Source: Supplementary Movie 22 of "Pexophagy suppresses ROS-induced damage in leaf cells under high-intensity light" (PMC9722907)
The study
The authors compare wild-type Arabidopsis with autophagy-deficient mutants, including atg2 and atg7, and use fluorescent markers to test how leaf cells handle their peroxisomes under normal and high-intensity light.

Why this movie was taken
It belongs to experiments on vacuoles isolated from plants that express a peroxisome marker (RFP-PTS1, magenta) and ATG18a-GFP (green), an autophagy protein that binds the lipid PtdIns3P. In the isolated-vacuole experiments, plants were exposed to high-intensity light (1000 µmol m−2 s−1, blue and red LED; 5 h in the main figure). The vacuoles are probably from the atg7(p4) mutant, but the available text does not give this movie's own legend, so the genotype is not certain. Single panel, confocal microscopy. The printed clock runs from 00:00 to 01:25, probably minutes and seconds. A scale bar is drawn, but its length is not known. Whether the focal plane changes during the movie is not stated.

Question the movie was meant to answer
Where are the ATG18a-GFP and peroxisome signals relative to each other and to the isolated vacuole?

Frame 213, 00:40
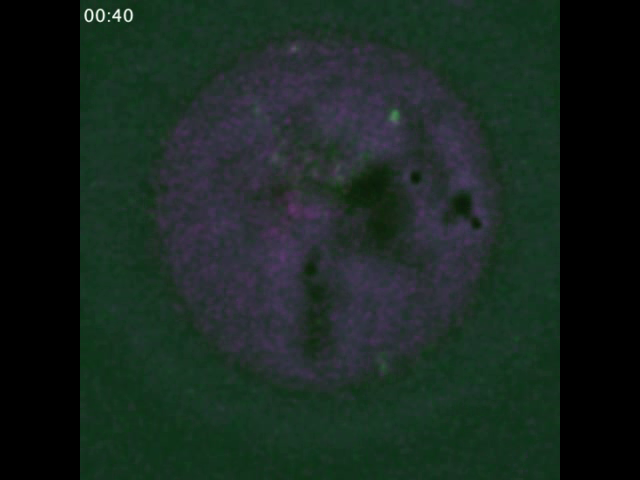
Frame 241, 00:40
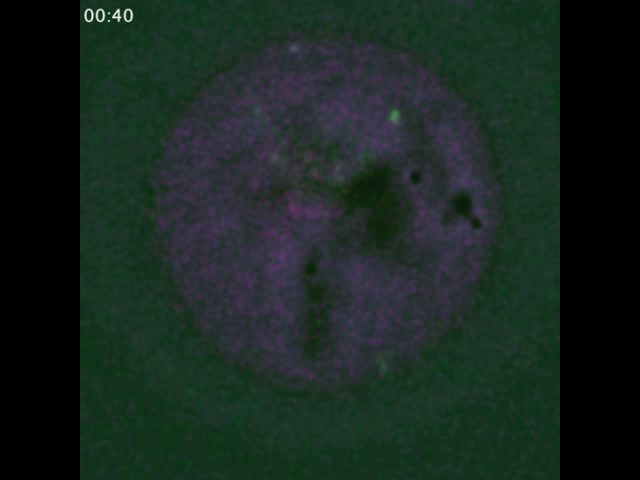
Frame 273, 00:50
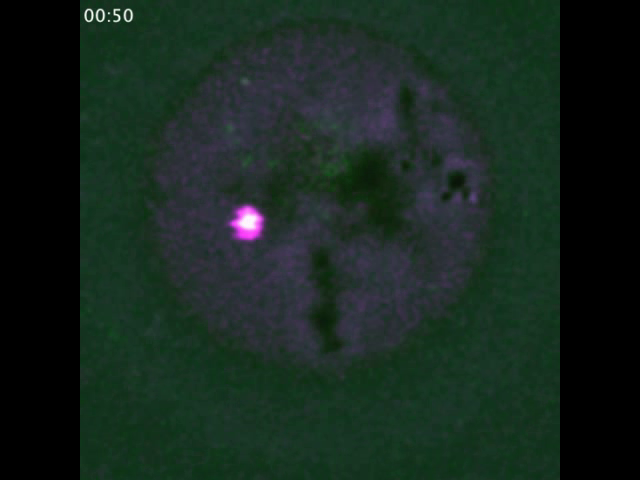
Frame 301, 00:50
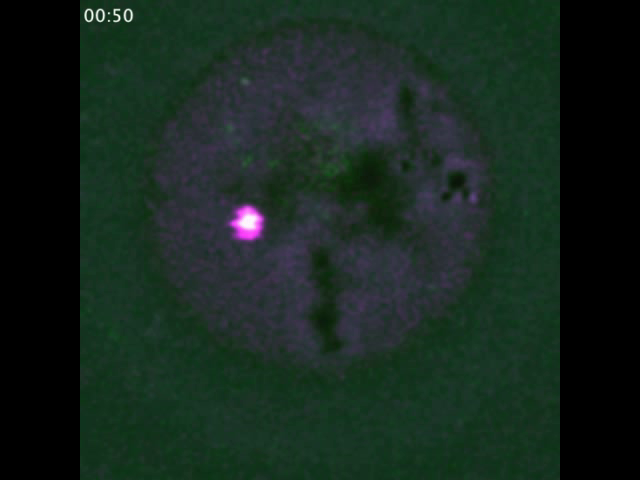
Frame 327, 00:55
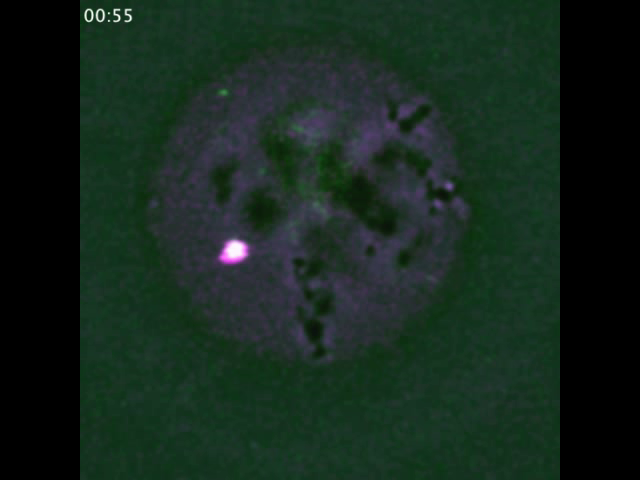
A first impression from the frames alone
A lumenal-looking body keeps strong ATG18a-GFP-channel signal alongside RFP-PTS1. Frames show intense signal in both channels, with an RFP-only margin and haze around much of the body. Established knowledge: plant vacuoles are normally acidic and proteolytic, which dims GFP much more than many RFPs. Inference: the GFP may be freshly delivered or shielded by an intact membrane, the vacuole may have lost acidity during isolation, or the body may lie in a tonoplast infolding. If it is truly lumenal and the plant is atg7, ATG18a-marked peroxisomal material may enter by a microautophagy-like route that does not need ATG8 lipidation. Saturation or broad autofluorescence could mimic the overlap.

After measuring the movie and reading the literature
Two-colour body deep inside one isolated vacuole
In one vacuole isolated from an autophagy mutant, a 2-3 micrometre body bright in both the peroxisome and ATG18a colours appears in 6 of 18 images several micrometres inside the outline, although the movie's legend says peroxisomes stayed on the surface; whether it has truly entered the vacuole is untested.

What is missing comes first. This movie has no tonoplast marker, pH dye, separate chlorophyll channel or unlabelled vacuole, so which side of the membrane the body is on, why its GFP shines and how it got there are all untested. The count is one vacuole and one movie.

Isolated vacuoles let one ask whether peroxisomes blocked in an autophagy mutant are stuck to the tonoplast or have entered. The legend says that in this atg7(p4) vacuole they stay on the surface. One body does not fit that description.

The movie holds 18 images, each repeated about 30 times, and focus travels between one pole and the equator. In 6 of the 18, a compact body is bright in both colours; a detector finds one such body in each of those six and none at 00:30, 00:40 or 00:45. This is not cross-talk: red-only objects carry 2-9% green, the body 38-61%, and loose green specks carry little red. Both channels are at their display ceiling, so the ratio is not quantitative and the magenta margin is probably saturated red blur.

The body lies 6-12 um inside the section outline and, if the vacuole is a sphere, 4-10 um from its surface. Surface debris in those planes is only soft shadow. A check in Movie 19, with a tonoplast marker, puts most bodies at zero gap, but axial blur gave some stationary ones apparent gaps up to about 3 um. Five of the six gaps here clear that comfortably, one narrowly. The body also shifts 2-3 um in 5 s relative to debris. Four of five steps exceed free diffusion, so drift, rotation, matching error or a second body may contribute. I infer a loose lumenal body at 55%; a membrane pocket is the main rival.

Identity is weaker still: cytoplasm trapped at isolation and an autofluorescent inclusion remain. A red crescent at 00:30 near the same place had no green. The wild-type counterpart has no green spot, but its lumen is nearly saturated red.

The paper shows a relative: an aggregate inside the outline, against the rim, with an ATG18a-positive tip, and legends saying 'on/inside' (Supplementary Figs. 28c, 29c). A reviewer asked whether aggregates were within vacuoles. Elsewhere, NBR1-marked chloroplasts enter vacuoles of atg7 plants after intense light, while high-light chlorophagy was also reported to need ATG5 and ATG7.

Verdict: the observation stands for one vacuole. It questions the legend's wording for one body and does not establish peroxisome uptake without ATG7.

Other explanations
(Probabilities overlap: some concern location, some identity, some route.)
1) Surface body seen through blur or projection: against, five of six gaps at least 6 um and debris defocused in the same planes; for, no z-scale and a flattened vacuole would reduce the true vertical gap. 0.1.
2) Deep tonoplast pocket, cytosolic side, neutral pH: for, the paper reports cavities around about 40% of atg7 aggregates and shows an aggregate inside the outline against the rim, and it explains bright GFP simply. Against, shifts of 2-3 um every 5 s, whereas inward bodies of Movie 19 stay in place. 0.3.
3) Cytoplasm trapped inside during isolation via protoplasts: nothing here excludes it. 0.25.
4) Broadly autofluorescent lumenal inclusion: untested. A plain chloroplast is unlikely, as the large red-only objects, which may be chloroplasts, show G/R 0.02-0.03. 0.25.
5) Bleed-through: rejected by both one-colour controls in the same movie. 0.03. Saturation explains the red-only margin but not the green core.
6) Vacuole lost acidity: would preserve GFP on any lumenal body; untested. No extra green in the lumen (45-52 vs 47-53 outside), weak red haze (35-54 vs 20-23).

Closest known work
PMC9722907 (source, opened): the nearest. Two-colour peroxisomes on atg7 vacuoles, and an aggregate inside the outline with an ATG18a tip. Left as new: only that one compact body is well away from the rim and changes position, which the legend does not describe.
PMC10156165 (opened, passages): nearest outside paper. After intense light, NBR1-decorated chloroplasts occur inside vacuoles of atg7 Arabidopsis by a microautophagy-type route. Same stress and ATG7 independence; cargo is chloroplasts, marker NBR1, and lumenal position was tested in cells with a vacuolar dye.
PMC7226842 (opened, passages): review; anthocyanin microautophagy without ATG5, yeast micropexophagy needing Atg7 and Atg18, high-light chlorophagy incomplete in atg5 and atg7. It speaks for and against.
PMC6901504 (abstract only): starvation microautophagy reduced in atg2, atg5, atg7.
PMC3986517 (abstract only): plant pexophagy review.
My searches found no paper with ATG18a-GFP plus a peroxisome marker on a lumenal body in atg7; the searches covered titles and abstracts only.

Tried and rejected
Bleed-through. Sequential-scan offset (at most about 0.2 um). Counting 320 frames as independent. First threshold outline leaked at the caps and was replaced by a circle fit; cap fits have residuals up to 15 px and were not used for depth. The 00:30 magenta crescent as the same body out of focus: not counted, no green. Movie 21 as a clean negative: weakened by its bright red lumen. Free diffusion as a good fit to the motion: withdrawn, four of five steps are larger than predicted. Movie 19 as proof that gaps are accurate: narrowed, since blur inflated some to about 3 um; its 'object' at (336,288) is a drawn arrow and was ignored.

